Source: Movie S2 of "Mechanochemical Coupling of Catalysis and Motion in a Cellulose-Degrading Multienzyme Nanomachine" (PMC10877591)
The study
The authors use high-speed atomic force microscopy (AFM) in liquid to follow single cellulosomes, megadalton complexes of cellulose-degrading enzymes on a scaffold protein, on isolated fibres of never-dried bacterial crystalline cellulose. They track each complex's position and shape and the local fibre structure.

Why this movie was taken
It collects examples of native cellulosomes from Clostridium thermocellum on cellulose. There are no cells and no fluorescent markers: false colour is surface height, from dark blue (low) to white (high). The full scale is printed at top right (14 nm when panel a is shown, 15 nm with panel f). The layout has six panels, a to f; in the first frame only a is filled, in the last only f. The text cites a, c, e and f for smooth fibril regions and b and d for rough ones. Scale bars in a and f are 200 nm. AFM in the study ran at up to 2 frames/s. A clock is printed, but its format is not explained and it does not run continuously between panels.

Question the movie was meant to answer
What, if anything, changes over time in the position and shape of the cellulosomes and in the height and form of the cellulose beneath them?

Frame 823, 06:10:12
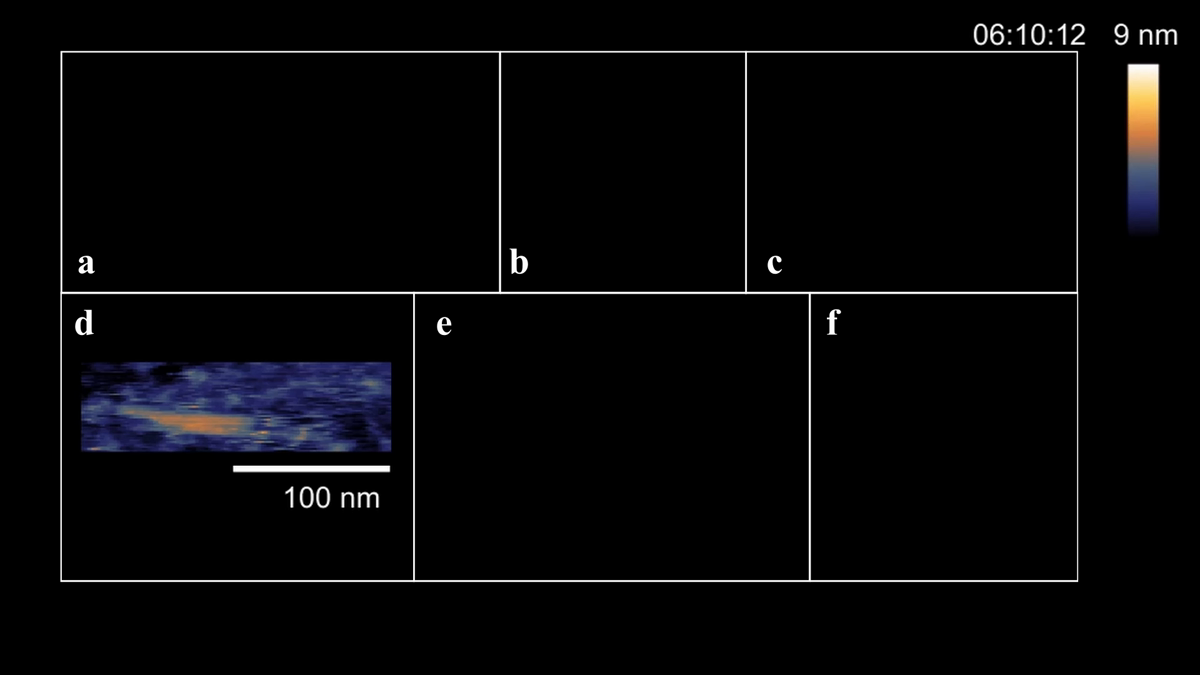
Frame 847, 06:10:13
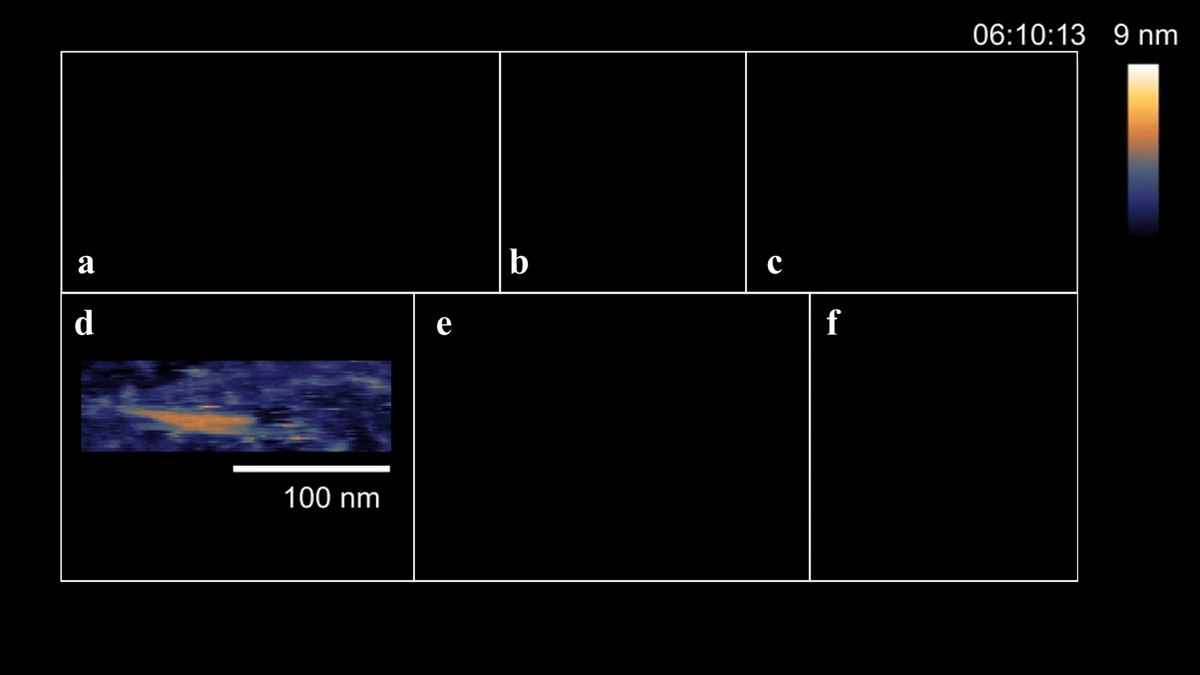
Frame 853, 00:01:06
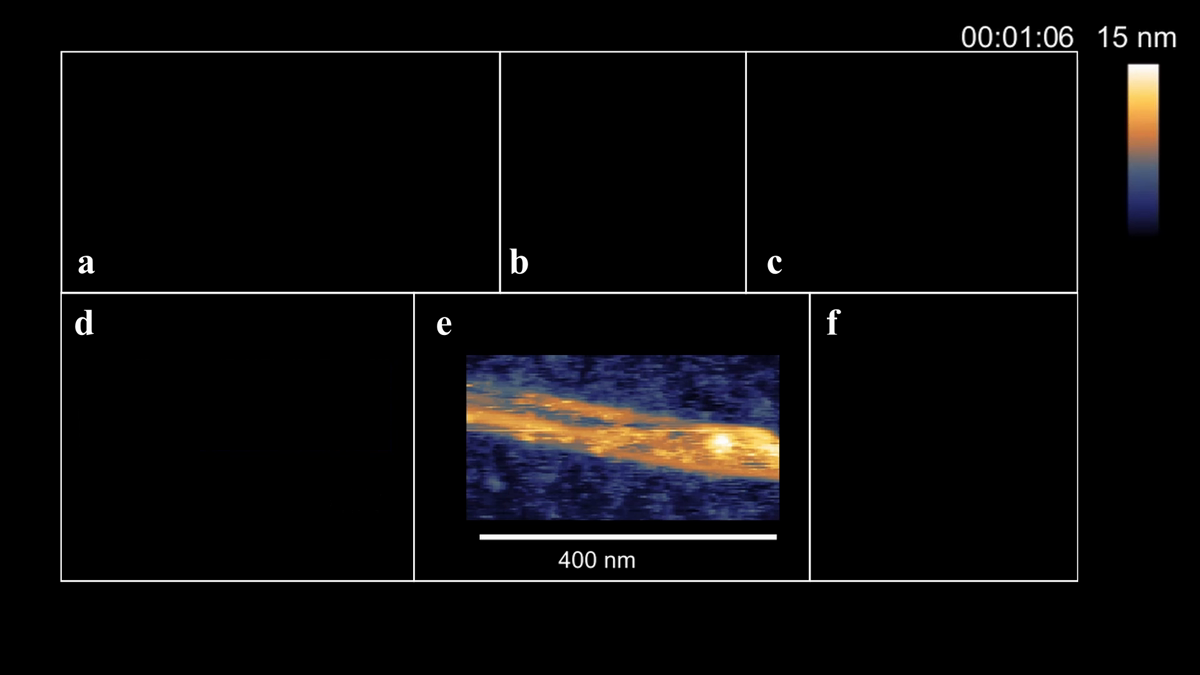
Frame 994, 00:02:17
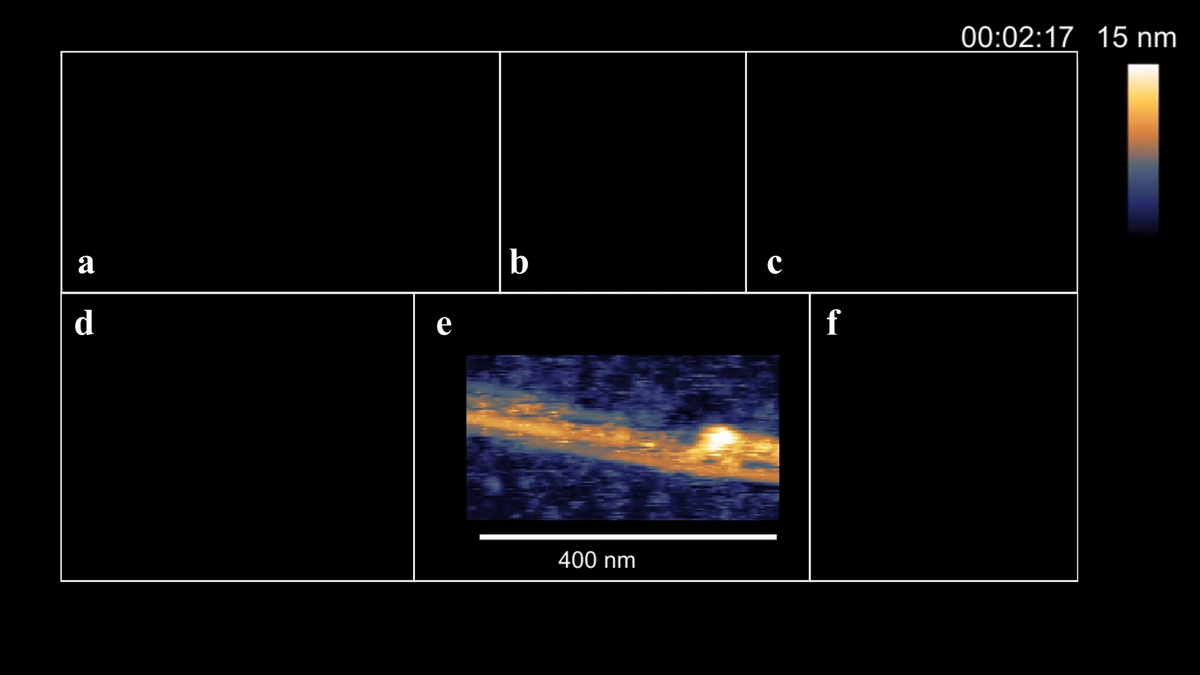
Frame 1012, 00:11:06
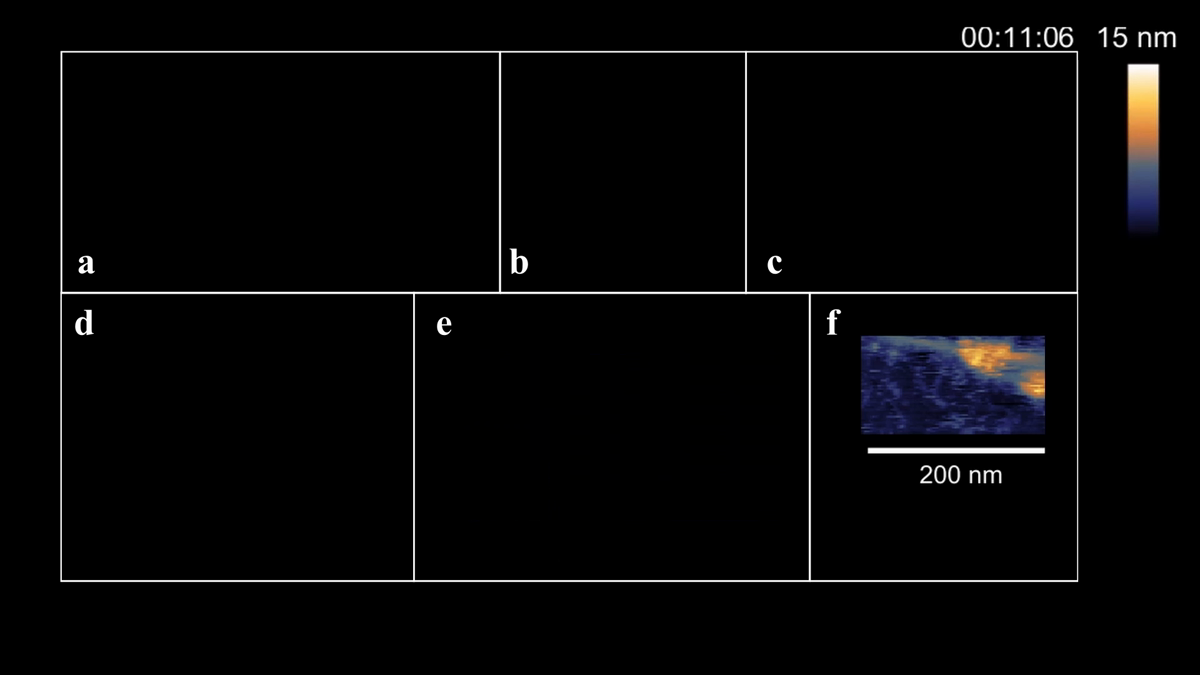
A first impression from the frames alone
The travelling mass may accumulate displaced cellulose, rather than being enzyme alone. Seen in frames: in e the body looks modest on the strand (frame 898) and larger and taller beside the resident (frame 934). In f the mass is tall and rounded after the thin fibre has gone. Inference: a peeled or recoiling fibril would gather into the advancing body, giving one-way travel, loss just behind it and a growing peak without full digestion. Joining a second complex would also enlarge it, so volume measured during travel before contact is the decisive quantity. The notes mention peeling but do not use volume conservation to test it.

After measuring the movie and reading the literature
Moving cellulosome does not visibly gather displaced cellulose
A cellulose-eating enzyme complex looks bigger after it reaches a second one, but in none of three stretches where such a body could be followed on its own (17 to 30 s each) did its volume build up, so the swelling is better explained by two complexes sitting together than by swept-up cellulose.

Does a moving cellulosome sweep up the cellulose it strips, so that it swells as its track disappears? If so, its volume must grow while it travels alone. That test came out against the idea: 0 of 3 measurable travel segments grew. The composition test, a labelled scaffold protein, cannot be run on this movie.

In panel e, 11 distinct images are each repeated. A body advances 23-30 nm per image through four of them, and a bigger, taller mass is then seen beside a resident. The strand does lose material. During travel the body's rise over the original surface stays at 4.8-5.2 nm. Its volume rises briefly to frame 898 but returns by 913, although the path it crossed lost 3.2 thousand nm3.

The enlargement comes in one step, where the clock jumps 11 s instead of 5.5 s and the body would have to move 81 nm. A bump was already there. The mass then stays level until the increment disappears in the last image. One fact cuts the other way: the added volume, 5.4-6.8 thousand nm3, is larger than the traveller by one baseline (2.2-3.0) and at or above it by the other (4.3-6.1). A second arrival is therefore a serious possibility, and joining versus landing is not settled.

Panel a gave the cleaner test, because the body crosses a thin arm over bare graphite. Over four images its volume is 4.05-4.24 thousand nm3 while body plus nearby strand falls from 4.78 to 3.47. Its peak rises from 6.7 to 10.6 nm, as expected if the complex becomes more compact, a change the paper describes. Just before, between frames 244 and 250, the measured volume jumps, but two objects are close together there. An earlier segment in panel a falls by about half.

Panel f cannot test the incoming body, which is cut off at the image edge. Later the joined mass rises about 20% and then declines.

Seen: loss of strand, larger contact mass, no lasting growth in three segments of one movie. Inferred: that the mass is two or more enzyme complexes. Untested: its composition, and the other movies, which were viewed but not measured. The paper plots shape, speed and distance, not body volume. Its nearest relatives describe loosened fibrils removed by the tip and enzyme clusters moving together. The accumulation reading is not supported.

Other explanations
1. Displaced or peeled cellulose accumulates in the body: about 8%. For: size of the contact increment; temporary rise to frame 898 in e; panel a step from 244 to 250; rising peak in a; about 20% rise in f at 1054-1135. Against: 0 of 3 segments show lasting growth; in panel a leg 2 volume is constant to about 5% while body plus strand falls 27%; leg 1 halves.
2. Fresh landing of a second complex (included in the 85%): for, the 81 nm jump and earlier bump; against, the traveller vanishes from its strand in the same image, which the simplest joining account explains.
3. Elongated-to-compact shape change: raises height without volume; fits panel a leg 2. Cannot explain the e contact step alone.
4. Imaging and levelling artefact alone: about 7%. Tip broadening and per-image zeroing add error, but the contact step is more than 10 times the disc null SD.

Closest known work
Nearest: PMC10877591 (opened, source): same events, explained as a burnt-bridge motor with multilayer degradation; no body-volume test.
PMC8576811 (opened, keyword passages): cellulosome removes fibre volume in steps; loosened fibrils can become mobile and be removed by the tip. Differs: no carried material described in those passages.
PMC9442579 (opened, keyword passages): clusters of free cellulases move together, strip fibrils, then disengage. Same: a larger moving mass can be several enzymes. Differs: not cellulosomes.
PMC4828794 (abstract opening only): CBH I peels microfibrils.
Left as new: only the negative volume check on three segments of one movie.

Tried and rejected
Gaussian-plus-plane fits (before contact 7.1, 8.0, 6.9, 3.9; after 6.7-12.3 thousand nm3): unstable widths and baselines. Annulus baselines (2.5, 2.1, 1.8, 1.2): biased by the nearby ridge. Whole-field conservation in e: scatter about 5 thousand nm3. Panel a without strand subtraction suggested 8% growth in a 28 px disc from 250 to 268; subtracting strand-free images left +2.6% in 24 px. Panel a 220-238 not used because of mask clipping and an automatic jump to another object; from 274 the body overlaps the left mass. First colour decodings included text above the bar and were redone.

